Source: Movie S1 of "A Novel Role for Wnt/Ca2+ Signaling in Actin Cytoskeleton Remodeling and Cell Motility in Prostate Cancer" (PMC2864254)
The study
The authors measure the signalling protein Wnt5A in human prostate tissue and cell lines, and test which Wnt pathway operates in prostate cells and what it does to the actin cytoskeleton and cell movement.

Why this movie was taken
To follow intracellular calcium in living PC3 cells, a human prostate carcinoma line, in an experiment with recombinant Wnt5A (100 ng/ml; PBS was the vehicle in separate controls). Cells grown as a monolayer were loaded for 1 h with two calcium dyes and imaged in PBS on a confocal microscope (20x dry objective, 488 nm excitation). Both panels show the same field: left, Fluo-4 (green, 510-580 nm), brighter when calcium rises; right, Fura Red (red, 600-700 nm), which dims when calcium rises with this excitation. The movie has 200 frames. The frame interval, scale and the frame at which Wnt5A is added are not given.

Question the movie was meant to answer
Does the signal of either calcium dye change over time in these cells, and if so in which cells, when and how?

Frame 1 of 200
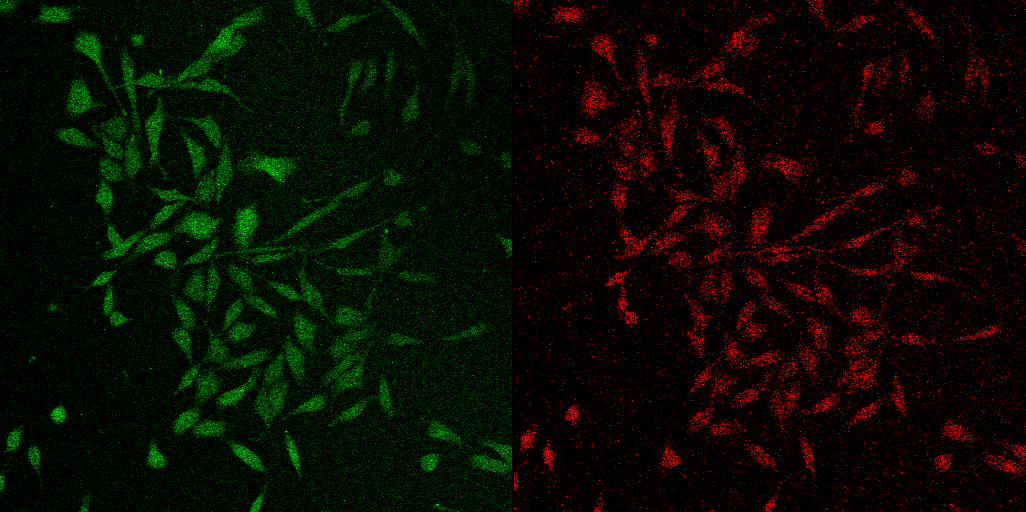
These PC3 prostate carcinoma cells keep cytosolic calcium low, near 100 nM in most resting cells, by pumping it into the endoplasmic reticulum and out across the plasma membrane. In other cells, Wnt5A binding to Frizzled receptors, sometimes with co-receptors such as ROR2, can activate phospholipase C through G proteins. The resulting IP3 opens store channels, and the released calcium can act on CaMKII, PKC and, through them, actin and motility. The experiment asks whether PC3 cells use this route. A real calcium rise should brighten Fluo-4 and dim Fura Red in the same cell, whereas dye loss or a focus shift should move both the same way. If the PBS lacks added calcium, which is not stated, stores would probably supply most of any rise.

Most cells look to be at rest, though one frame cannot establish a baseline. They are spindle-shaped or polygonal, some with long thin processes, and form a loose patch with open gaps. Nearly all hold both dyes, with modest, fairly even Fluo-4 and detectable Fura Red. A few plump cells have stronger Fluo-4, but they also keep clear Fura Red, so thickness or dye loading probably explains this better than high calcium. One small cell cut by the right edge has more Fluo-4 than the dim cells near it without clearly more Fura Red, so it may be caught during a calcium rise.

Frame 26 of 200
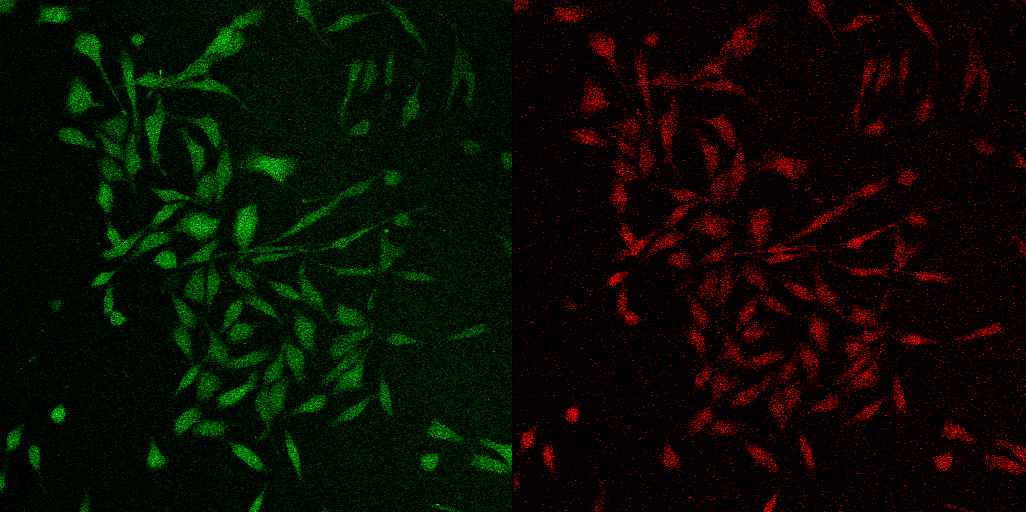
Two PC3 cells fire brief, separate calcium transients while the rest of the population holds near baseline. A cell cut by the right edge is already raised at frame 1, reaches about four times its resting Fluo-4 at frame 2 and is back near rest by frames 4-5; its Fura Red dips at the peak. The small rounded cell at the edge of the loose group in the lower right corner starts to rise near frame 6, about doubles its Fluo-4 by frames 8-9 and is back by frame 12. Its Fura Red falls by about a fifth at the peak, which fits a true calcium rise. A focus shift is unlikely, because neighbours do not brighten with either cell.

Such quick recoveries suggest bursts of release from the ER, probably through IP3 receptors, then cleared by SERCA and plasma-membrane pumps. Neighbours stay quiet, so no wave spreads to them. Without the Wnt5A addition time, this could be spontaneous activity or an early response. Elsewhere, small changes of about 5% move both dyes together and are not calcium signals, and cell shapes are unchanged.

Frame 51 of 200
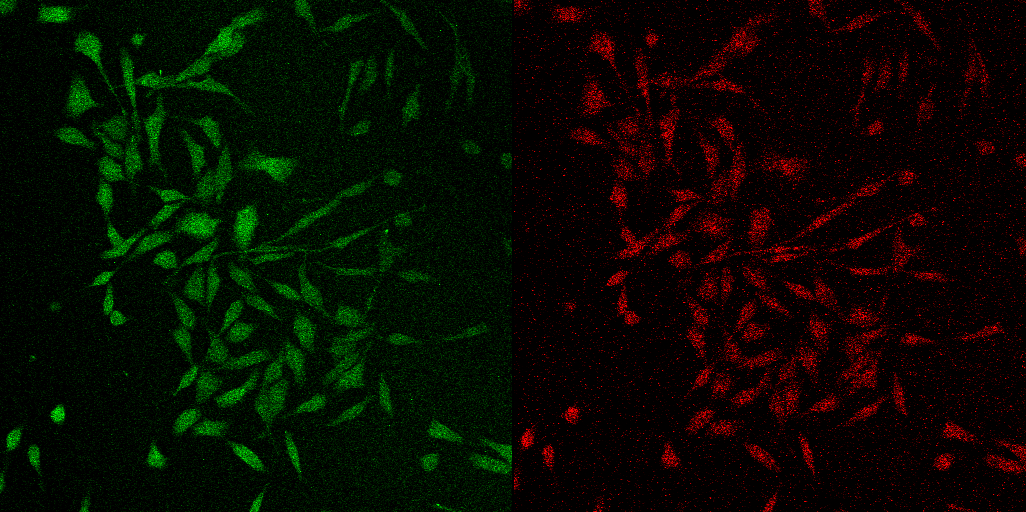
A third PC3 cell now fires its own calcium transient, while the cells touching it stay quiet. It is the small, rounded cell at the left edge of the central cluster, beside the two plump cells with strong Fluo-4. Its Fluo-4 creeps up from about frame 25, climbs from frame 31 to about twice rest at 36 and is back by 41-42. Its Fura Red dips by roughly a tenth at the peak, which fits a calcium rise but is close to the noise.

The slow foot followed by a steeper climb suggests calcium building to a threshold where channels open regeneratively, probably IP3-driven ER release, followed by pumping that takes about as long. Calcium entry could also contribute. The earlier responders are far away, so each cell probably crosses its own threshold. Such scattered firing could be spontaneous or an uneven Wnt5A response.

From about frame 43 another cell, on the left margin of the upper left group, begins a slower climb and holds about 1.6 times its resting Fluo-4 by 51. Elsewhere both dyes dip by a few per cent together around 38-50, so this is not evidence of lower calcium. Cell shapes hold.

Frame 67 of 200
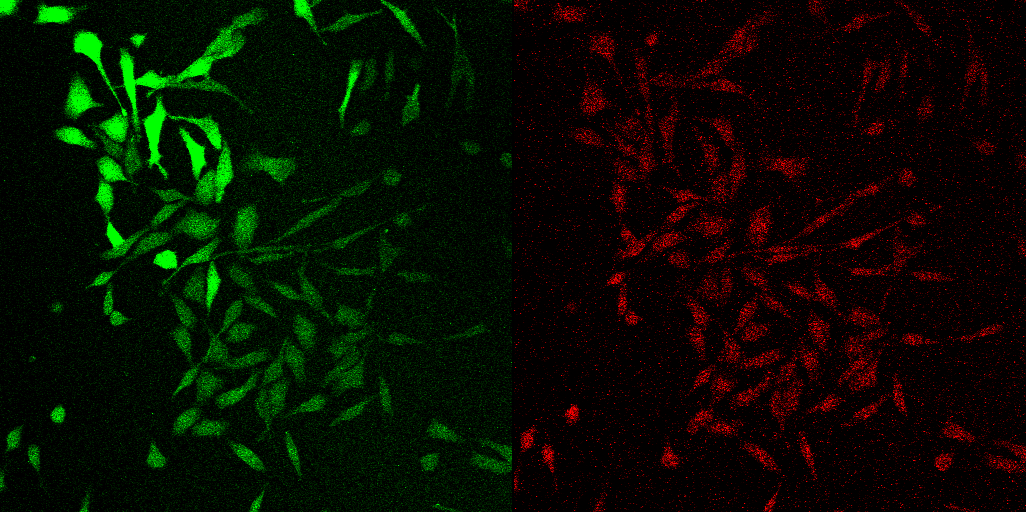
The PC3 cells switch from scattered single firings to a collective calcium rise, concentrated in the upper left group. The left-margin cell that was already climbing peaks near frame 56 at about three times rest, eases and rises again by 63-64. One top left corner cell rises gradually from about 53 and the other jumps at 62. In a third, with a long process, calcium rises first in the process at 63 and fills the cell body only by 66, so release spreads inside the cell. By 67 most of the upper group is high in Fluo-4, along with cells along the top, the first of the upper right group and one spindle at the top of the lower group. Fura Red in the early responders falls by about a fifth, which supports real calcium elevation. Most lower and right-hand cells stay near baseline, losing about a tenth of both dyes from about 62, an optical change perhaps linked to solution addition.

A stimulus arriving from the upper left, perhaps the added Wnt5A, would explain the order. Responders across open gaps argue against gap junctions alone. Released ATP is also possible, since scraping PC3 and A549 monolayers starts calcium waves, and in A549 these depend on extracellular ATP [PMC2857883]. The small rounded cell by the plump pair fires again, so its stores had evidently recovered.

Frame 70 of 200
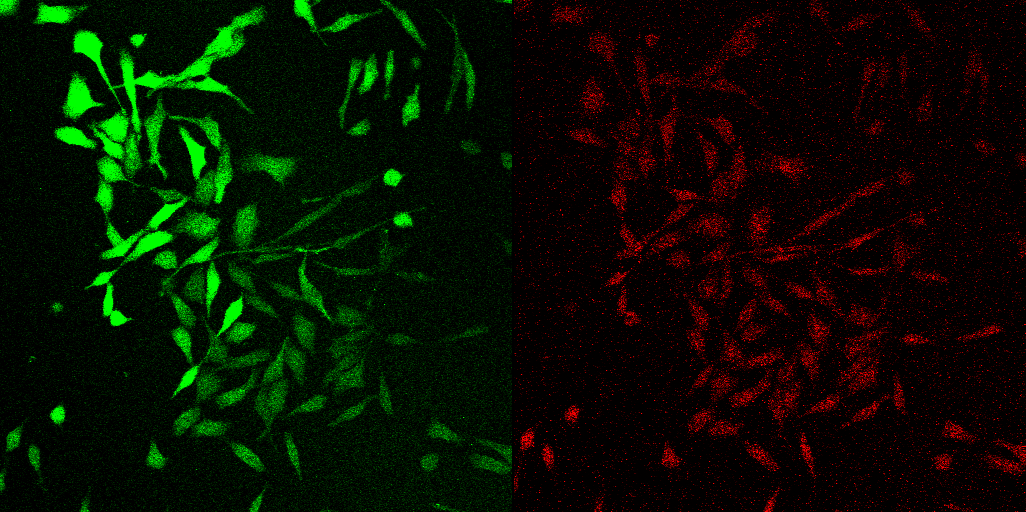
The calcium response sweeps down and rightward through the PC3 population, while some early responders already recover or fire again. Cells along the left margin reach high Fluo-4 at frame 68, the spindle cells just below them at 69, and a few cells at the top of the lower group by 70. The rest of the small group at upper right, whose first cell had fired by 67, and two rounded cells right of centre also join at 68-70. Most lower cells and the plump pair stay near baseline.

The rounded cells fire before the elongated cells between them and the main group, so the signal probably spreads through the medium, as arriving Wnt5A or released ATP would, with cells differing in sensitivity. Several cells in the upper group drop by 69, and the small rounded cell fades. One spindle cell in the upper ring dips at 68 and is bright again at 70, perhaps an early IP3-driven oscillation. Fura Red stays weak in many upper responders, arguing against a focus shift.

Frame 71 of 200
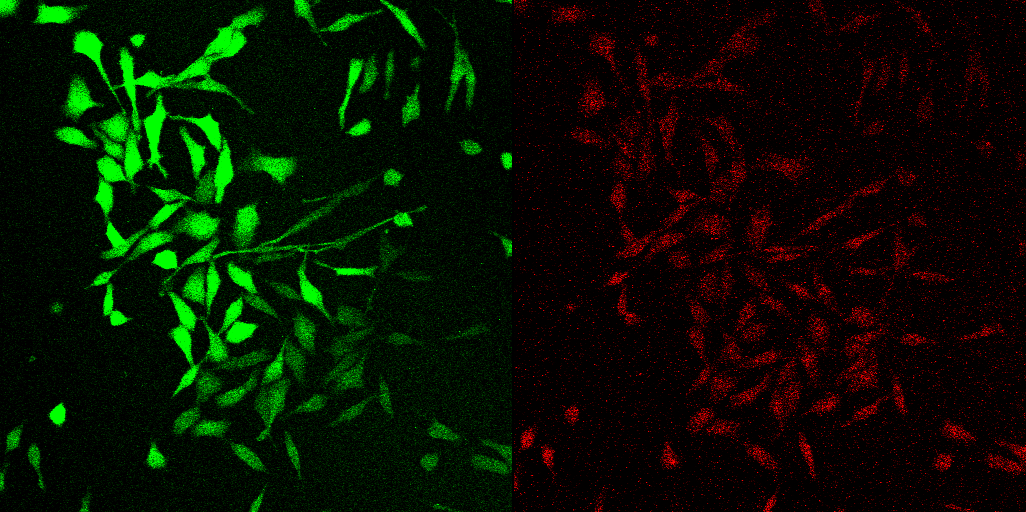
The calcium response moves deeper into the lower group of PC3 cells while earlier responders start to recover. Between these two frames Fluo-4 rises sharply in the cells along the top and left of that group, in a short spindle to their right, in several separate cells at the right edge and in some at upper right, including a small isolated cell near the edge. The plump pair brighten modestly. Cells at the bottom and lower right stay near baseline and keep clear Fura Red, so the front has probably not reached them or they have not crossed threshold.

Behind the front, several upper left cells and the upper of the two rounded cells dim within one frame, probably as release channels close and pumps clear calcium; the lower rounded cell, which fired later, is still high. Three cells around the upper ring brighten together as the spindle cell they enclose falls again. This out-of-phase behaviour strengthens the case for cell-autonomous, IP3-driven oscillation. Isolated cells joining across open gaps still favours a signal carried in the medium, though Wnt5A and released ATP remain indistinguishable.

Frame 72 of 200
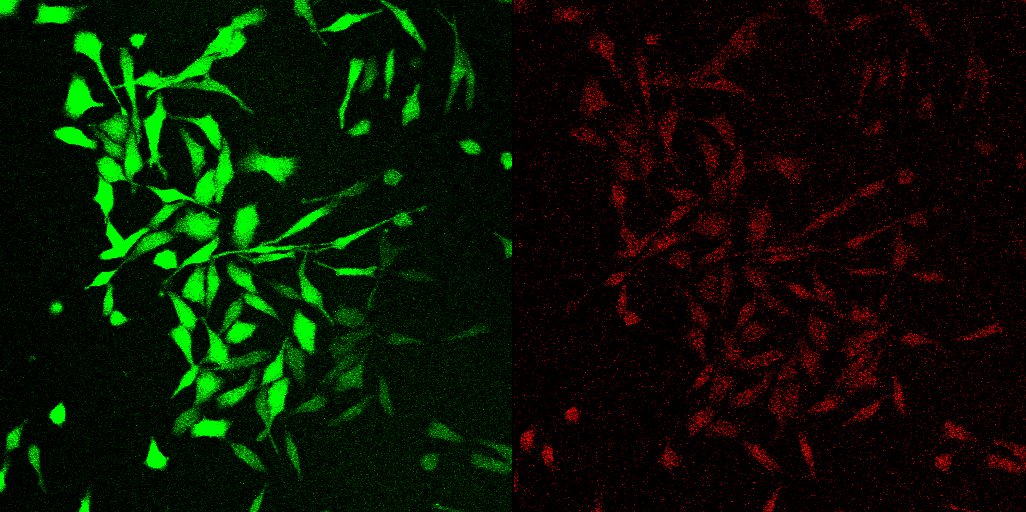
The calcium front now reaches the elongated PC3 cells that the two rounded cells had preceded, and pushes towards the bottom of the main group. Several long spindles gain Fluo-4 along body and process within one frame, so calcium rises almost throughout each cell, probably by regenerative release along its ER. A polygonal cell right of centre, two cells low in the group, one at its bottom edge and an isolated cell below also brighten sharply. The last two appear to lose Fura Red, supporting real calcium rises.

Recruitment remains cell by cell: quiet cells lie directly against strong responders, which fits differing receptor levels or IP3 thresholds better than free gap-junction spread. The lower right cells still hold baseline. Behind the front, several cells that fired by 71 already dim as pumping overtakes release, while a previously dim cell in the upper ring fires, so the response there is still asynchronous.

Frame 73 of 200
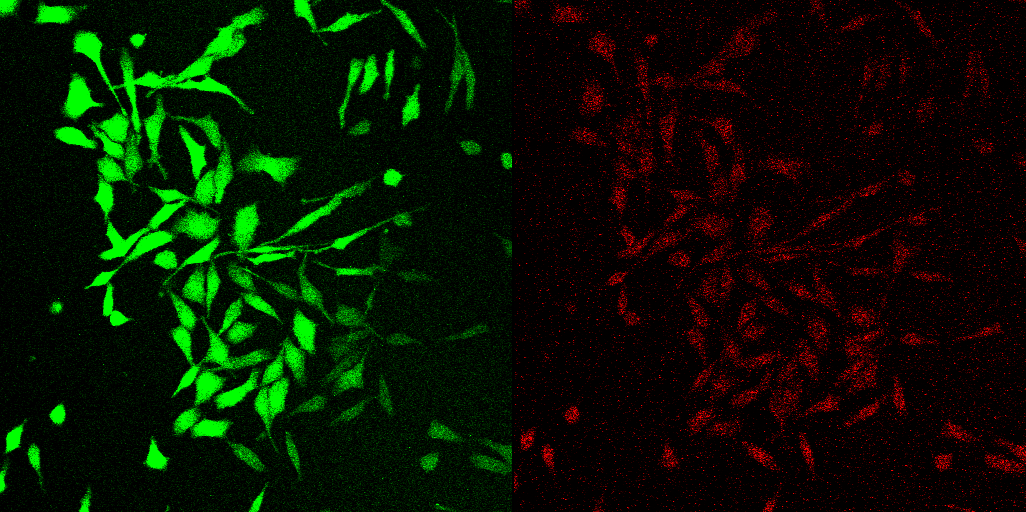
The PC3 response now combines continued recruitment with repeated firing behind the front. About eight further cells cross threshold, mostly low in the main group and including one that had stayed quiet beside strong responders, so its delay was not lasting insensitivity. The spindle cell enclosed by the upper ring, dim at 72, is high in Fluo-4 again, its second return since 68, while cells along the ring's right side fall. The upper of the two rounded cells right of centre also fires again after dimming at 71, and its Fura Red seems fainter. Refilling by SERCA and recovery of IP3 receptors from calcium inhibition would probably allow such repeats, if IP3 stays raised.

Two elongated cells on the left of the main group brighten again, as do two spindles at upper right. Nearby, several lower-group cells already dim, showing quick clearance. A cell at the group's lower right edge gains slightly, but most cells beyond it remain near baseline.

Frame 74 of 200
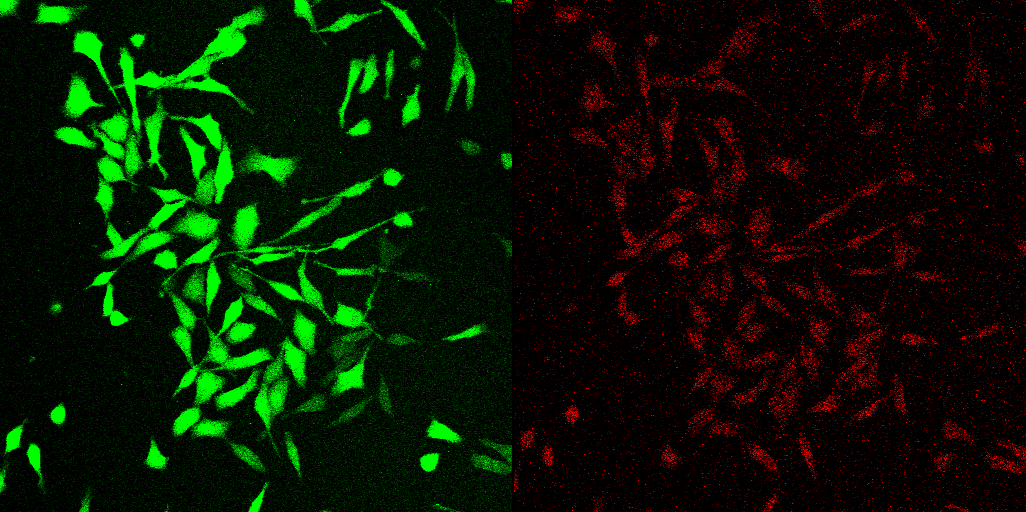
The calcium front now enters the lower right PC3 cells that had held baseline. In one frame Fluo-4 rises sharply in two polygonal cells at the main group's right edge, a separate spindle beyond them and two cells in the lower right corner. One of these corner cells appears to be the small rounded cell that fired alone near frame 9, so its stores can release again. Fura Red seems fainter in that cell, fitting a real rise. Its neighbours and several thin cells along the group's right edge stay dim, so thresholds or signal arrival still differ between adjacent cells.

Behind the front, cells on the upper ring's right side refire after falling at 73, while the cell below the spindle they enclose dims. The lower rounded cell right of centre also fires again. Several cells in the middle of the lower group fade as others light, consistent with unsynchronised, probably IP3-driven cycles of release and reuptake.

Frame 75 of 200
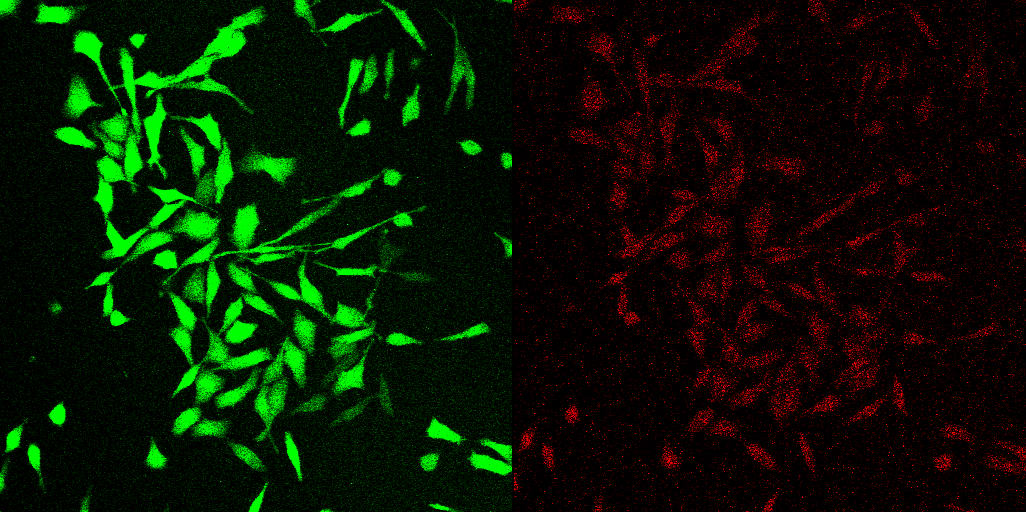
The calcium response recruits most of the remaining quiet PC3 cells at the lower right. The dim neighbours of the small rounded corner cell reach high Fluo-4 just as that cell begins to fall, a lag of about one frame. A short spindle beyond the main group's right edge, one or two cells under the polygonal cell there and a spindle at the group's bottom also brighten sharply. Fura Red is too noisy to confirm each rise.

A small isolated cell near the upper right edge refires: it first rose at 71-72 with the edge cell beside it, fell by 74 and now reaches its highest Fluo-4 so far. Touching no other cell, it must run this cycle of release and clearance on its own, or follow a signal in the medium. A few thin cells along the group's right margin still hold low Fluo-4 with clear Fura Red, so they remain unrecruited.

Elsewhere, one upper polygonal cell, an elongated right-hand spindle and several lower-group cells dim, probably because SERCA and plasma-membrane pumps now outpace release.

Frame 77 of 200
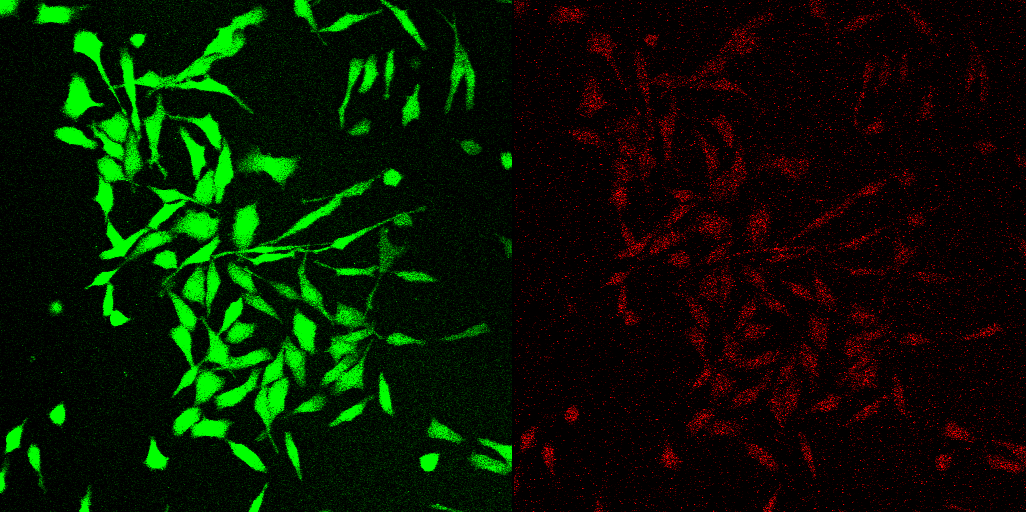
The last quiet PC3 cells at the right margin of the main group now fire, so their silence was delay rather than inability to respond. Three neighbouring spindles at the lower right and a thin cell higher on that margin stay dim through frame 76, then reach high Fluo-4 together by 77. Fura Red appears weaker in some of them, supporting real calcium rises. Cells farther out fired earlier, so the delay probably reflects slower IP3 build-up or a higher release threshold more than signal arrival. A triangular cell beside the thin one gains only slightly.

The small rounded corner cell falls at 76 and refires at 77, while its neighbours dim. A cell in the upper ring and one on the upper left margin also brighten. The isolated cell at upper right falls again after its second firing, as do the spindle beyond the right margin and several lower-group cells, probably through SERCA and plasma-membrane pumping.

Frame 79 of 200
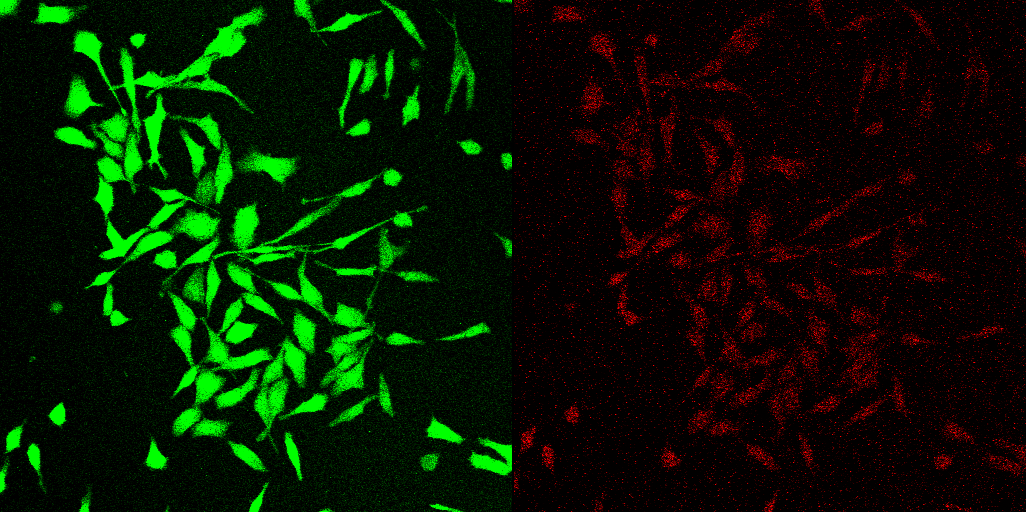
With almost every PC3 cell now recruited, the response continues as rapid cycling. Several cells have peaked two or three times since 71, about three to four frames apart: the isolated cell at upper right near 72, 75 and 79, and the lowest cell of the group above it near 71, 74 and 78. The lower rounded cell right of centre and the spindle beyond the right margin both jump to high Fluo-4 at 78. Their different phases fit cell-autonomous cycles, each probably started when the stimulus reached that cell. A short spindle at the right margin dips at 78 and rebounds at 79, too quick to fit full store emptying.

The triangular cell at the right margin finally fires at 78, reaching over four times its resting Fluo-4 although it looks modest beside more heavily loaded cells, then eases. The small rounded corner cell falls by 79 after firing at 77-78. The long spindle right of centre instead fades over both frames, as SERCA and plasma-membrane pumps probably overtake IP3-driven release. Fura Red is too noisy to follow individual cycles.

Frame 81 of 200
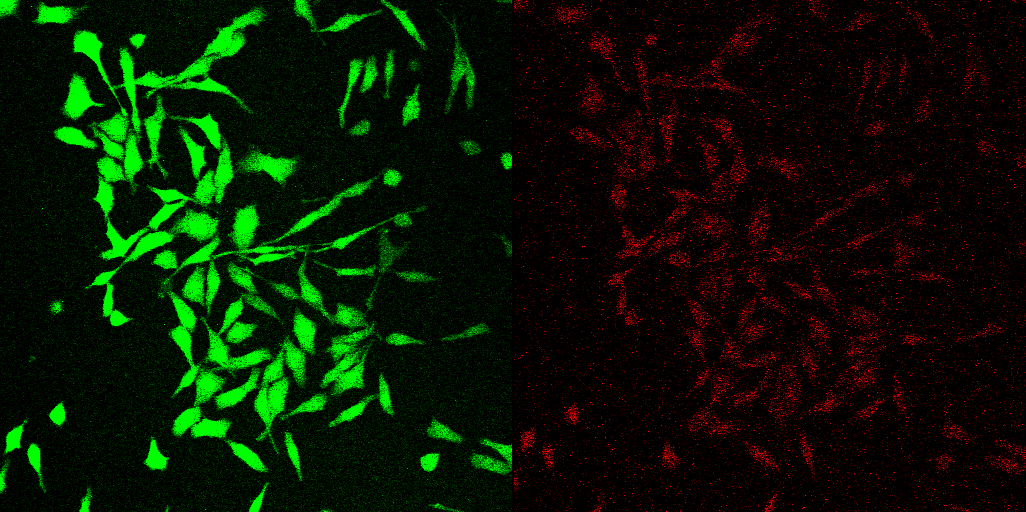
Many cells on the right side of the PC3 population enter a falling phase together, while most left-hand cells keep high Fluo-4. The isolated cell at upper right drops over two frames, a cell in the small group there fades, and the lower rounded cell, the triangular cell and the spindle beyond the right margin decline together. The rounded cell and the spindle last rose three frames ago, so this is probably a trough in three- to four-frame cycles rather than lasting recovery. Several spindles in the upper part of the lower group also dim, probably as SERCA and plasma-membrane pumps overtake release. Saturated Fluo-4 could hide similar dips on the left.

Firing continues. The long spindle right of centre, which had been fading, returns to high Fluo-4 along its body at frame 80, while the spindle just above it falls by 81. The small rounded corner cell refires at 80 as a polygonal neighbour dims, so nearby cells can cycle out of step. A polygonal cell on the lower group's left and a small isolated cell far to the left also brighten at 80. Two lower right spindles, joined by a thin process, dip at 80 and rise by 81 in step.

